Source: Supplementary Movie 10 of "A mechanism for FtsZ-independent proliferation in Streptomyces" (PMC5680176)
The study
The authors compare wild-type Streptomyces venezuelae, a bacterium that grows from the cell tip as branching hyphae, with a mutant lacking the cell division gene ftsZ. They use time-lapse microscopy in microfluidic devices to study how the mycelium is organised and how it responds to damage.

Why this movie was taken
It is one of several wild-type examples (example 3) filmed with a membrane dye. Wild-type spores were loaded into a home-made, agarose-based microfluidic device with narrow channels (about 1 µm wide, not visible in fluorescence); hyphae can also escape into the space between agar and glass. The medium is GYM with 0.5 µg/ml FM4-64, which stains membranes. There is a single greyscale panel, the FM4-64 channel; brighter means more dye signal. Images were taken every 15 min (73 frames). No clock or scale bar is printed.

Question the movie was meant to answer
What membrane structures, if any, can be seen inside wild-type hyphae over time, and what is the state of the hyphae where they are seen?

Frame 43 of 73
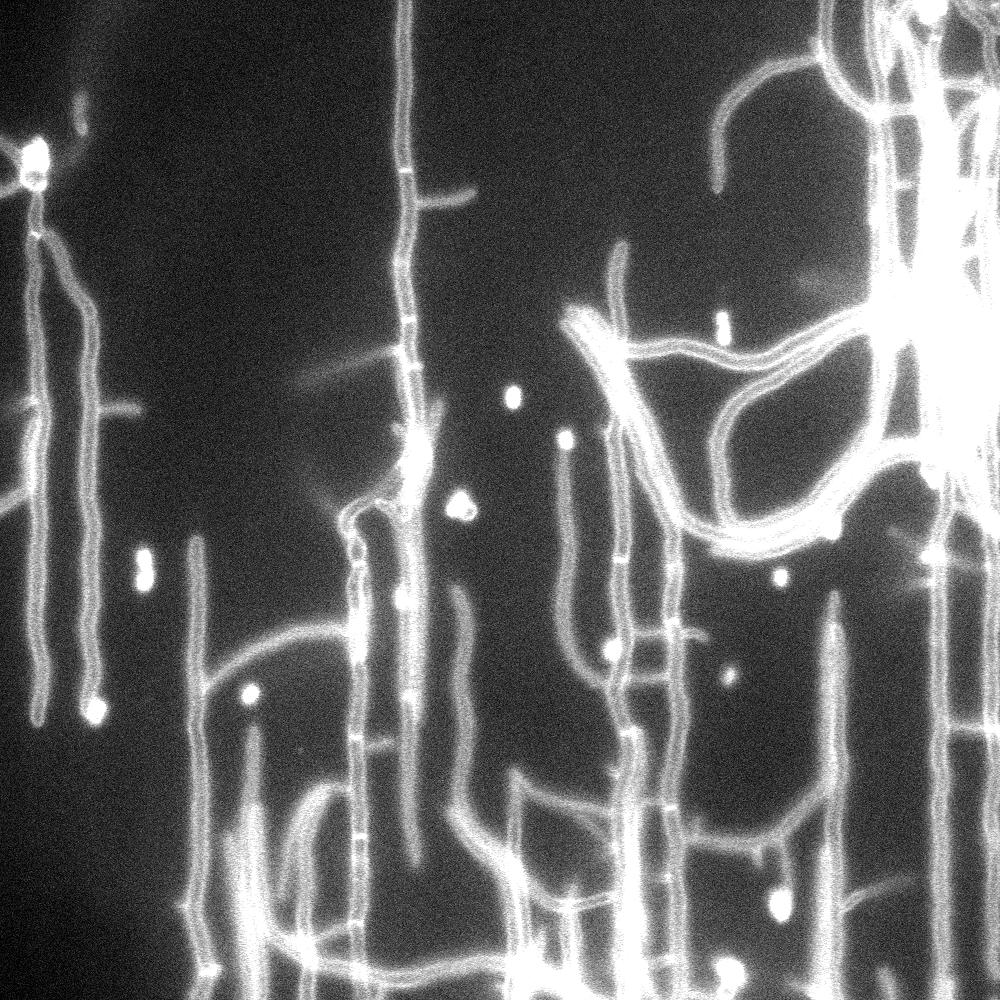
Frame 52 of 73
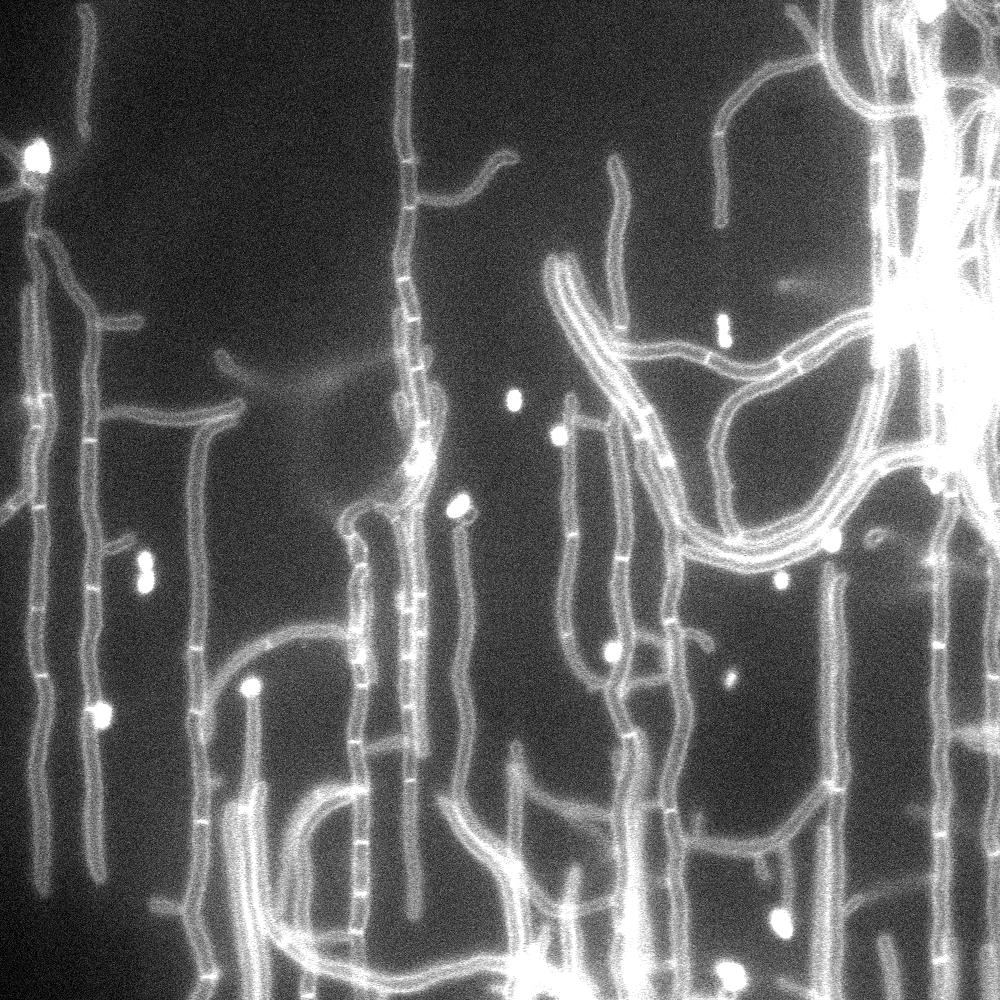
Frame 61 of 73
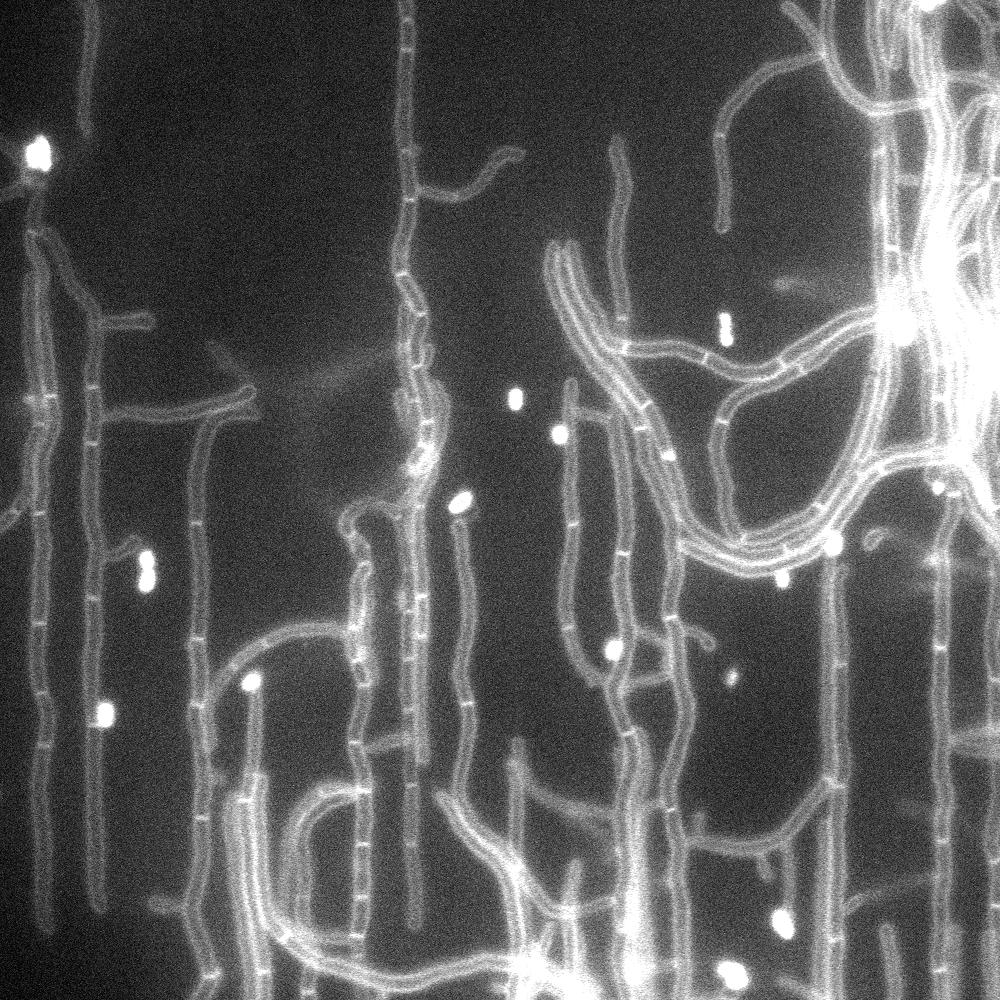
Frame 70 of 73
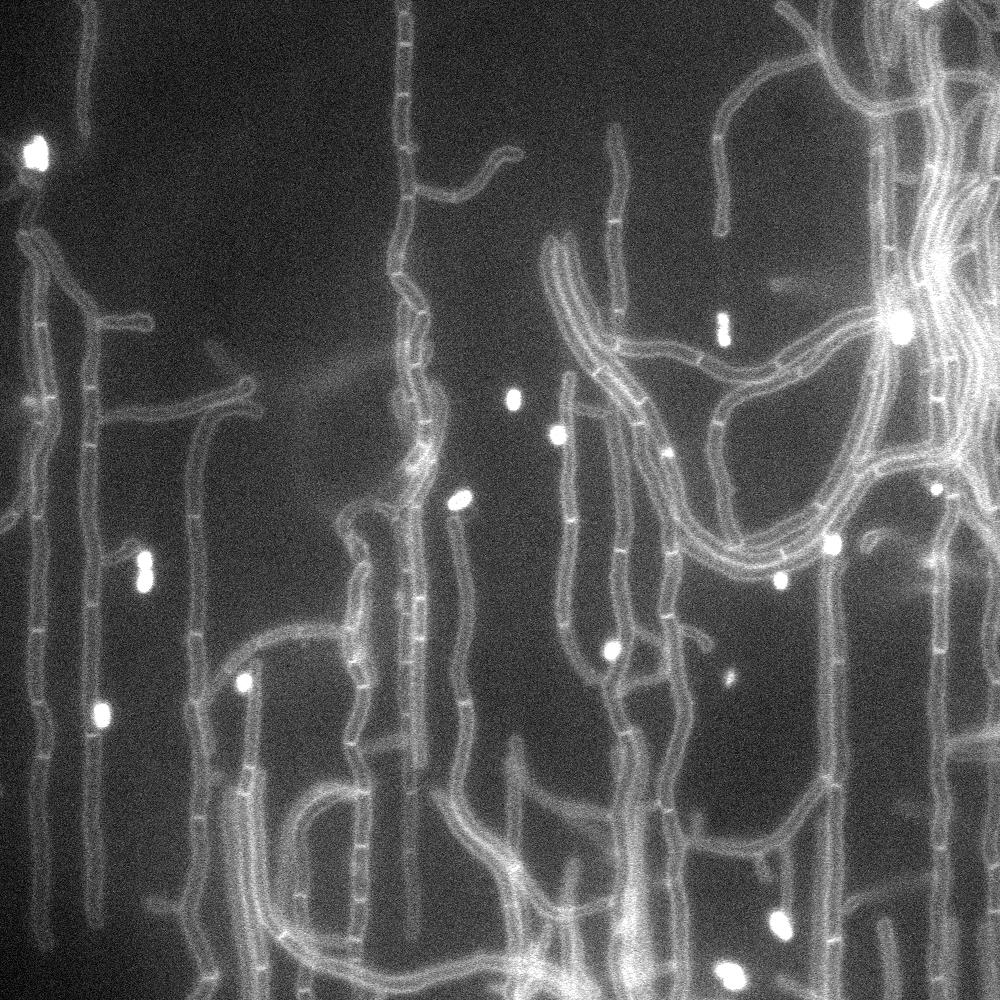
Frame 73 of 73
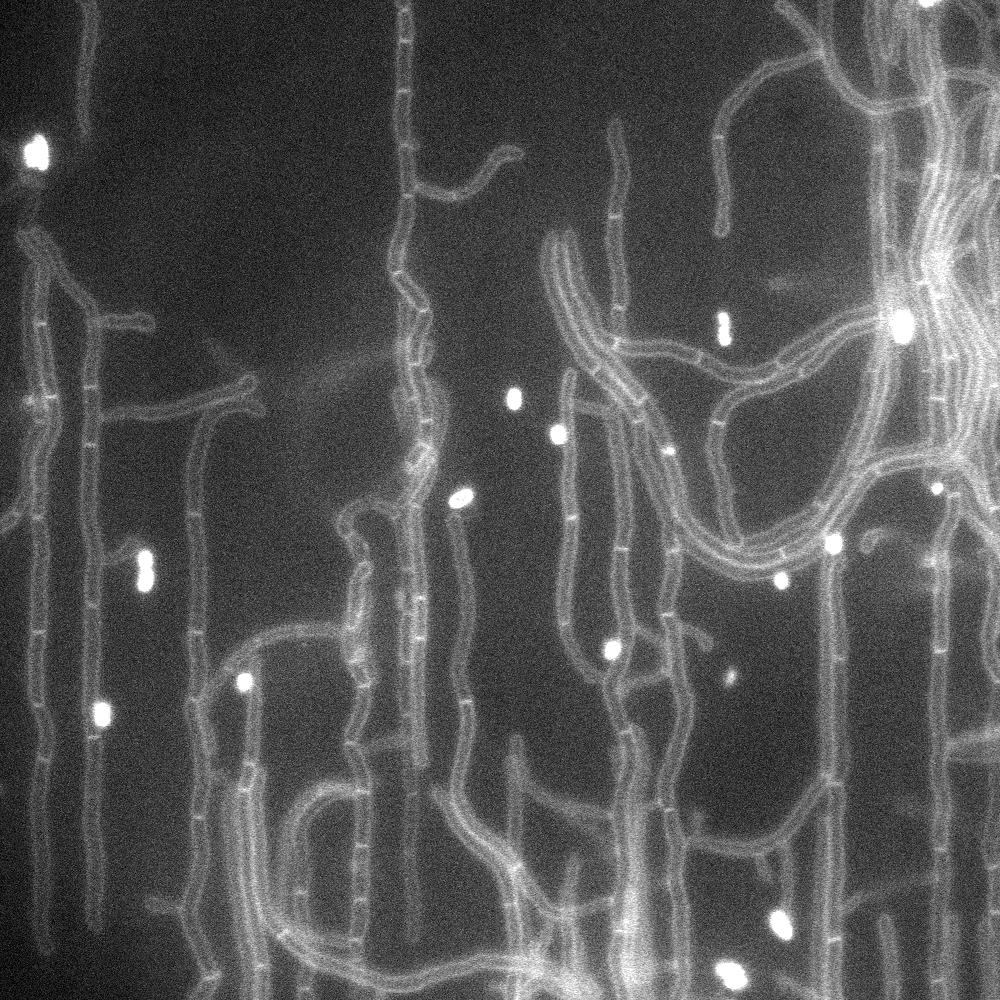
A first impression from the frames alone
Old compartments between septa keep lengthening. Earlier measurements in the notes found that the same septa move apart while a nearby loose spore stays put. Sliding alone cannot change spacing. Streptomyces growth is generally described as confined to tips, so lengthening of older segments is unexpected. It may be wall stretch from turgor or osmotic change, or slow lateral-wall synthesis. Late in the movie much of the apparent tip advance could come from this and not from tip growth.

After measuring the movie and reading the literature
Bacterial threads keep stretching behind their tips
In two films of the thread-forming bacterium Streptomyces venezuelae, 31 of 39 measured segments between marks behind the tip grew longer by 2 to 12 percent over a few hours while the tips were slowing, although this bacterium is usually described as growing only at its tips; the cause was not tested.

What is missing comes first: no wall pulse-label, osmotic step or matched control exists in these movies, so the cause of the effect below is untested.

Streptomyces is taught as a tip grower. Cross-walls are natural marks along its hyphae: a rigid hypha can slide, but the distance between two cross-walls cannot then change. After alignment to an ungerminated spore, other spores keep their spacing (at most about 0.8 px axial drift). Septa nevertheless fan apart in kymographs. With a visibility check on each mark, 13 of 17 intervals here lengthened by 2-12%, against a spacing noise of 0.2-0.3 px. Lengths along the centreline agree. Four intervals did not lengthen: three have short windows, and one rests on a doubtful mark.

Movie 11 repeats it in 18 of 22 intervals. Movie 9 adds two intervals from one hypha (+6.6%, +2.7%). In one S. coelicolor hypha 0 of 3 clean intervals changed; their 266 px span stays within about 0.5% over 3.25 h. This shows the method can return nothing, but medium and dye differ and tips there had largely stopped.

The first reader's wording needs correcting. "Old" wall here is only a few hours old. Strain is slower in older wall when intervals are pooled (rho -0.76, 26 intervals), but within single Movie 11 hyphae this is significant in 1 of 3, and the far-left hypha shows the reverse order. I therefore do not claim a graded zone. The suggestion about tip advance holds in the two hyphae measured: septum displacement equals 38-58% of late advance.

My preferred reading is that the lateral wall still yields under turgor for hours while it matures (about 0.5). A slow osmotic swelling is the main rival (about 0.3), and lateral insertion cannot be excluded. No clear thinning is seen, but the width measure is coarse.

The source paper shows stills of these cross-walls, apparently including this very field in Supplementary Fig. 3a, and measures tip-elongation rates, but reports no interval lengths in the text and figures examined. The nearest paper opened, PMC7300013, describes structural differences between apex and flank in S. coelicolor without live extension. Seven searches found no report of it, with older literature out of reach. A D-amino-acid pulse with cross-wall tracking, with and without an osmotic step, would decide.

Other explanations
1. Slow osmotic or turgor change in the pad, with swelling of all hyphae: about 0.3. For: strain and tip speed fall together, and the far-left hypha is nearly uniform late. Against: neighbouring intervals differ from about 0 to 12%; this needs unequal wall stiffness. Untested.
2. Active lateral wall synthesis as main driver: about 0.2 (may overlap the best explanation). For: no clear thinning. Against: no incorporation evidence; the literature places insertion at tips. Untested.
3. Dye, light or confinement effect as a contributor: about 0.15. S. coelicolor in the same device type shows none (0 of 3 intervals), but in TSB with FM5-95 and with largely stopped tips, so not a matched control.
4. Image stretch, drift, focus, bleaching: under 0.02; spore spacing is constant.
5. Sliding of a rigid hypha: under 0.02; it cannot change spacing.
6. Straightening or tilt: under 0.05; centreline lengths agree.

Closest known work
Nearest opened: PMC7300013 (passages). S. coelicolor sacculi; in 2 of 9 tip datasets the apex is less dense than the flank; it cites a model of apical synthesis followed by transpeptidase modification along the lateral wall. Same: wall changes behind the tip. Left as new: live lengthening of intervals between cross-walls in S. venezuelae.
PMC5680176 (source, passages): same movies; no interval lengths.
PMC13432765 (opened, passages): wall inserted mainly at tips; lateral wall discussed for branching.
PMC4852455 (opened, passages): S. venezuelae sporogenic hyphae stop extending around Z-ring formation; whole-hypha extension, not intervals, in the passages read.
PMC3297577, PMC4990651, PMC8748795, PMC11481543: only titles and abstract openings seen; no mention of lengthening between cross-walls there.
Older autoradiography and hyphal mechanics papers were out of reach and may contain it.

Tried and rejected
Movie 11 was first registered to a spore being pushed by a hypha (its distance to another spore grew from 325 to 360 px); discarded and redone on a stable spore (control distance 566.6-568.4 px). Far-left 418 dropped (overlap). Movie 11 pair +16.6/-10.6% treated as a track jump and excluded. Movie 11 non-movers kept in the count: -0.4%, +1.2%, +1.2%, -3.1%. S. coelicolor: a peak near y=240 gave -4.0/+9.7% from two adjacent lines; three clean intervals are flat. The earlier idea that the oldest wall is nearly static is weakened: old intervals in Movie 11 range from about 0 to 4%. The slight widening (11 to 12 px) is not claimed, as haze falls at the same time. Lengthening during the fastest tip growth could not be tested well for lack of septa; one Movie 11 span rises from 110.1 to 111.6 px over frames 41-47 and to 121.0 by frame 73. NADA Movie 1 was only viewed; continuous dye cannot date wall. The ftsZ mutant was not tested.

